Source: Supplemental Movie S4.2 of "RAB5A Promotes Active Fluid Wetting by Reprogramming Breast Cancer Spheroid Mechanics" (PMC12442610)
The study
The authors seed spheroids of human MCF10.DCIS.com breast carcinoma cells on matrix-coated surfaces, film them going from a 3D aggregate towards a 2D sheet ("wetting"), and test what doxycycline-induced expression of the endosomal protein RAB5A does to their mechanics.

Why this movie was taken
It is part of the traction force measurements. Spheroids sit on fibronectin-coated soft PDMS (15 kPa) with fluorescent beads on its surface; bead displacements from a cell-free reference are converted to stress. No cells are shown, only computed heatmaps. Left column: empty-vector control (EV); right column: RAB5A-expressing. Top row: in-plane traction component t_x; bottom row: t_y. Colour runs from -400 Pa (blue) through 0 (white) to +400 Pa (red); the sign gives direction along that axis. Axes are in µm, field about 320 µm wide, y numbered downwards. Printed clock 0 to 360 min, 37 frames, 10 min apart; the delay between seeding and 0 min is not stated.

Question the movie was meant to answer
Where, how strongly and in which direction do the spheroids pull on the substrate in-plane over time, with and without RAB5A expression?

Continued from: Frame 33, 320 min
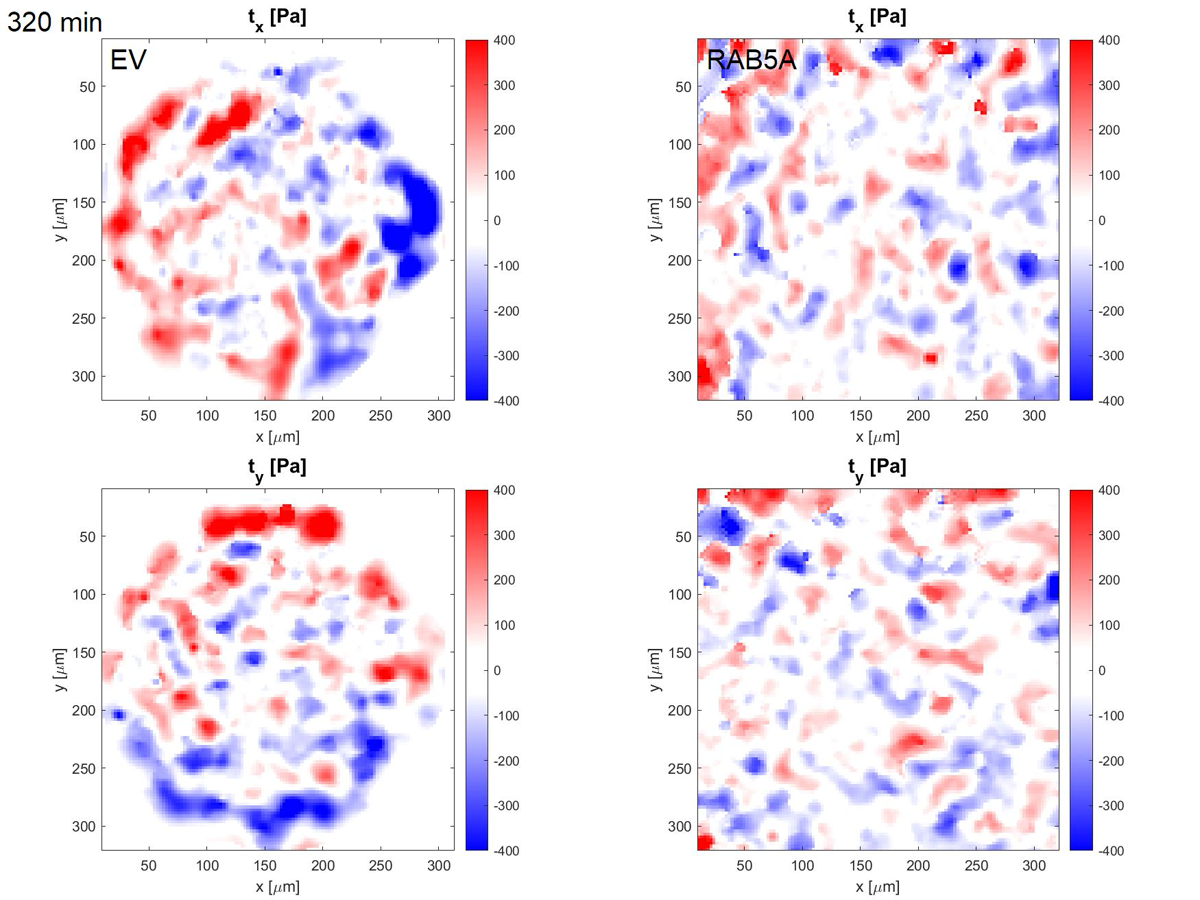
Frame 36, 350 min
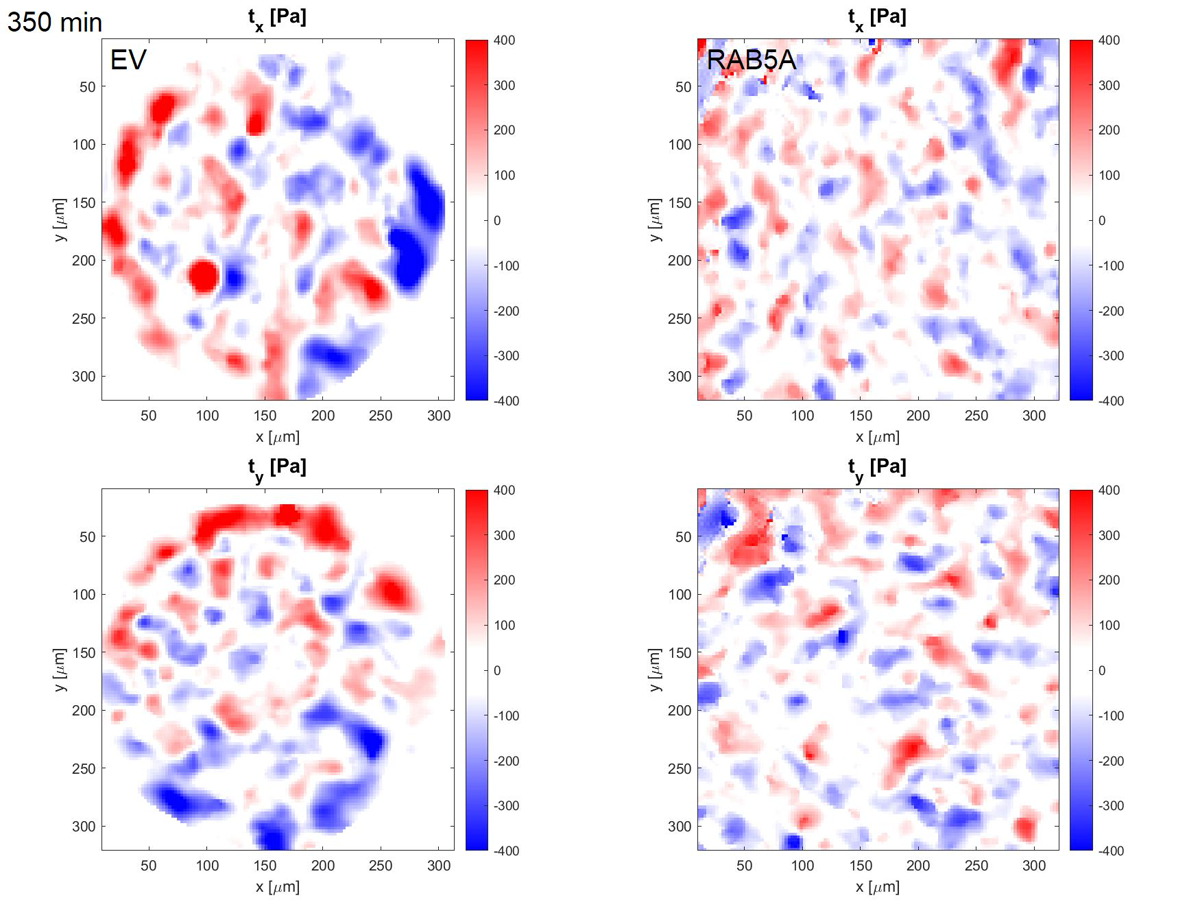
The RAB5A spheroid's cells now pull almost entirely over short distances. The last broad inward-pulling t_x band, along the visible flank, holds to 330 min, fragments by 340 and is reduced to small foci by 350; the cap's t_y at the field limit weakens too. Their loaded edge has probably passed out of view. Inside, one t_y focus toward the opposite pole recurs over 30 min, weakening at 330 and strengthening again, while another peaks at 330–340 min and fades, so adhesion lifetimes still vary. The jagged t_y block at one corner remains unreliable.

The control hardly spreads and its strong flank stays at the display limit, starting to separate into two foci again. The t_y arc that had joined into a thin band at one pole by 320 min breaks into weaker, separate sites from 330, as the edge there nears the field limit, while the opposite pole's t_y rim stays continuous. A t_y focus beside the strong flank strengthens and moves about 15 µm outward, probably as load shifts to newer adhesions. By 350 min an interior t_x pair pulls together about 25 µm apart; its negative side was already there at 340, but the positive side appears abruptly at the display limit, so a tracking error is possible.

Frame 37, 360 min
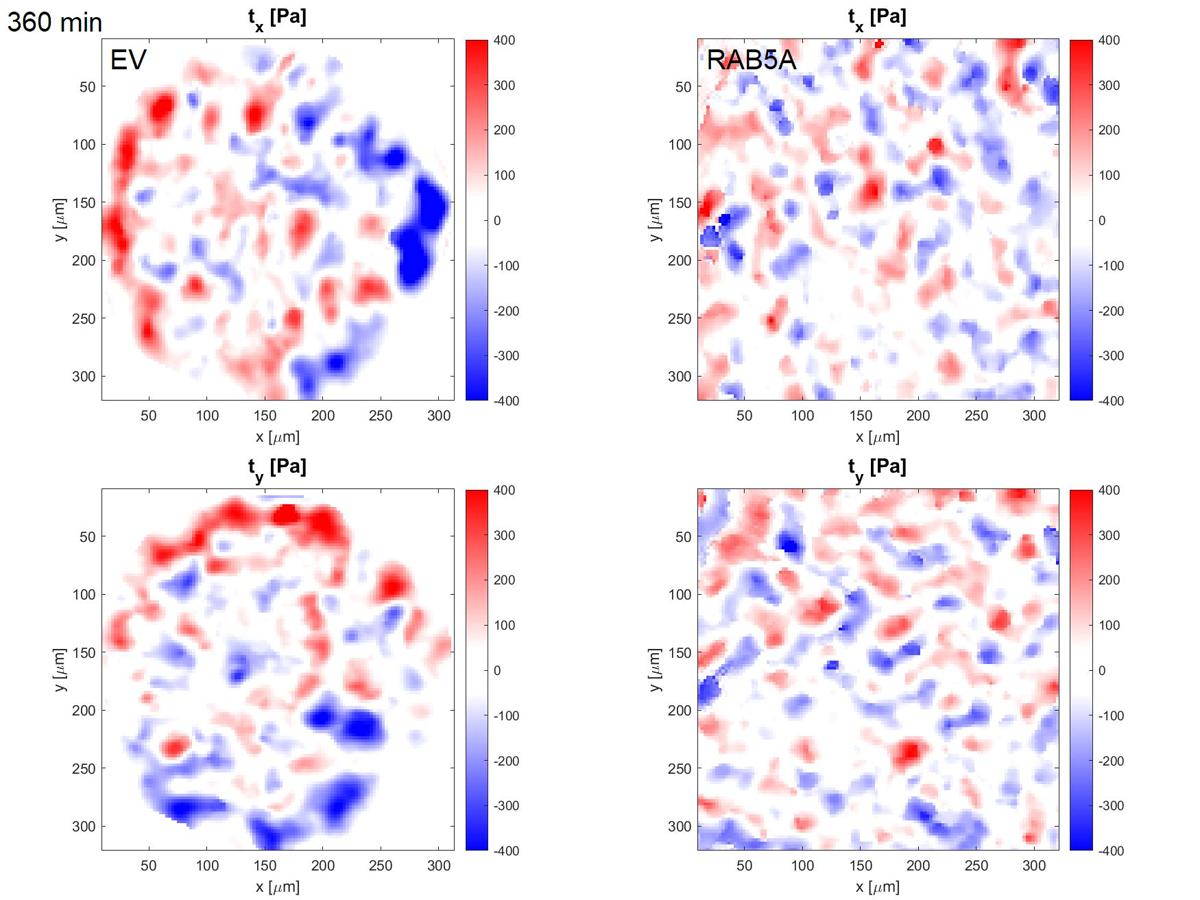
The RAB5A spheroid's cells in view end the movie balancing contraction over short distances, with no broad inward-pulling band left. Near the middle, a t_x patch compacts and strengthens facing an opposing patch about 25–30 µm away, while the t_y focus toward the pole opposite the cap lasts another 10 min, so some adhesions probably stay loaded as their neighbours turn over. The jagged corner block of t_y fades abruptly and similar jagged stress appears at another edge, supporting tracking error.

The control still pulls inward mainly through its rim, with the strong flank at the display limit and little expansion, although its mean stress eases by about a tenth. Its opposite t_x rim becomes more continuous as the t_y focus beside the strong flank shrinks, probably as load is shared between adhesions. The interior t_x pair from 350 min loses its negative side, leaving a small positive focus, so it was brief whether it was a real pull or an error.

The RAB5A margin has probably left the field, so these last maps alone cannot show how hard that rim still pulls or whether the whole spheroid pulls less.

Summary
A spheroid wets its substrate when edge cells form integrin adhesions farther out while actomyosin pulls them inward; junctions transmit part of that tension between cells. At 0 min both spheroids already pulled toward their centres. The control's traction was about 200 by 225 µm and concentrated at its rim; the RAB5A one's was about 160 µm across, with broader opposing bands.

The RAB5A spheroid sent out a narrow extension by 20 min, which broadened into a pulling cap by 100 min. By 150 min it reached roughly 250 × 295 µm. Its cap met the field limit from about 120–150 min and the other sides by 230 min. Mean stress stayed near 190 Pa to 130 min, then fell to about 160 by 150 and 120 by 210 min, while the area kept growing, so much the same summed pull was spread over more substrate. The visible region then held small opposing pulls, and the last broad flank band broke up by 340–350 min.

The control widened to about 300 µm, its area roughly doubling, with one side at the field limit from about 220 min. It kept its contractile rim and one flank at the display limit, while its other flank weakened and most interior pulls faded within about 30 min. Adhesion turnover probably underlies these shifts.

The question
The movie answers this partly. Direction is clear: both spheroids pull inward at 0 and 150 min, and the control still does at 360 min, mainly through its rim. The RAB5A spheroid's pull moves outward with its margin and becomes weaker per area before the margin leaves: the last visible flank lost about a third of its inward stress between 150 and 220 min. Its interior is then no clearly weaker than the control's until about 300 min, so the main contrast is at the rim. Summed pull was about 9–10 µN in both by 130–240 min, a lower bound because strong sites saturate at 400 Pa, mostly in the control. Late RAB5A maps miss the margin and cannot establish lower total traction. Faster RAB5A spreading recurs in the authors' other movies on fibronectin-coated glass, but the traction difference rests on one spheroid per condition, with different starting footprints, analysed-region edges and jagged tracking errors.

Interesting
1. The control's strong flank lasts 360 min yet moves about 45 µm outward with the edge. Its cells may keep renewing adhesions in one highly contractile sector, rather than holding the same ones. Persistence is clear; mechanism is uncertain. The authors' actin movie shows control spheroids keeping a thick peripheral actin band. Test: image paxillin and myosin live with unsaturated traction, then ablate or locally inhibit contraction there.

2. Opposing pulls about 20–35 µm apart fill the late RAB5A interior and also occur in the control. The RAB5A centre began with pulls coherent over about twice that distance, so its contraction became balanced more locally, perhaps over one or a few cells. I am moderately sure of the pattern but not its cause, since reconstruction can set a length scale. Test: overlay cell outlines, vary regularization, analyse cell-free gels, and compare interiors at matched distance from the edge.

3. The RAB5A extension precedes the broad cap, suggesting leader cells that recruit neighbours. The authors' actin and brightfield movies do show fan-shaped cells reaching out ahead of RAB5A spheroids, but confidence remains low because no cells are shown here and the analysed region may be redrawn. Test: track labelled cells in replicate spheroids, ablate the first cells out, and block integrin recycling or RAC1.

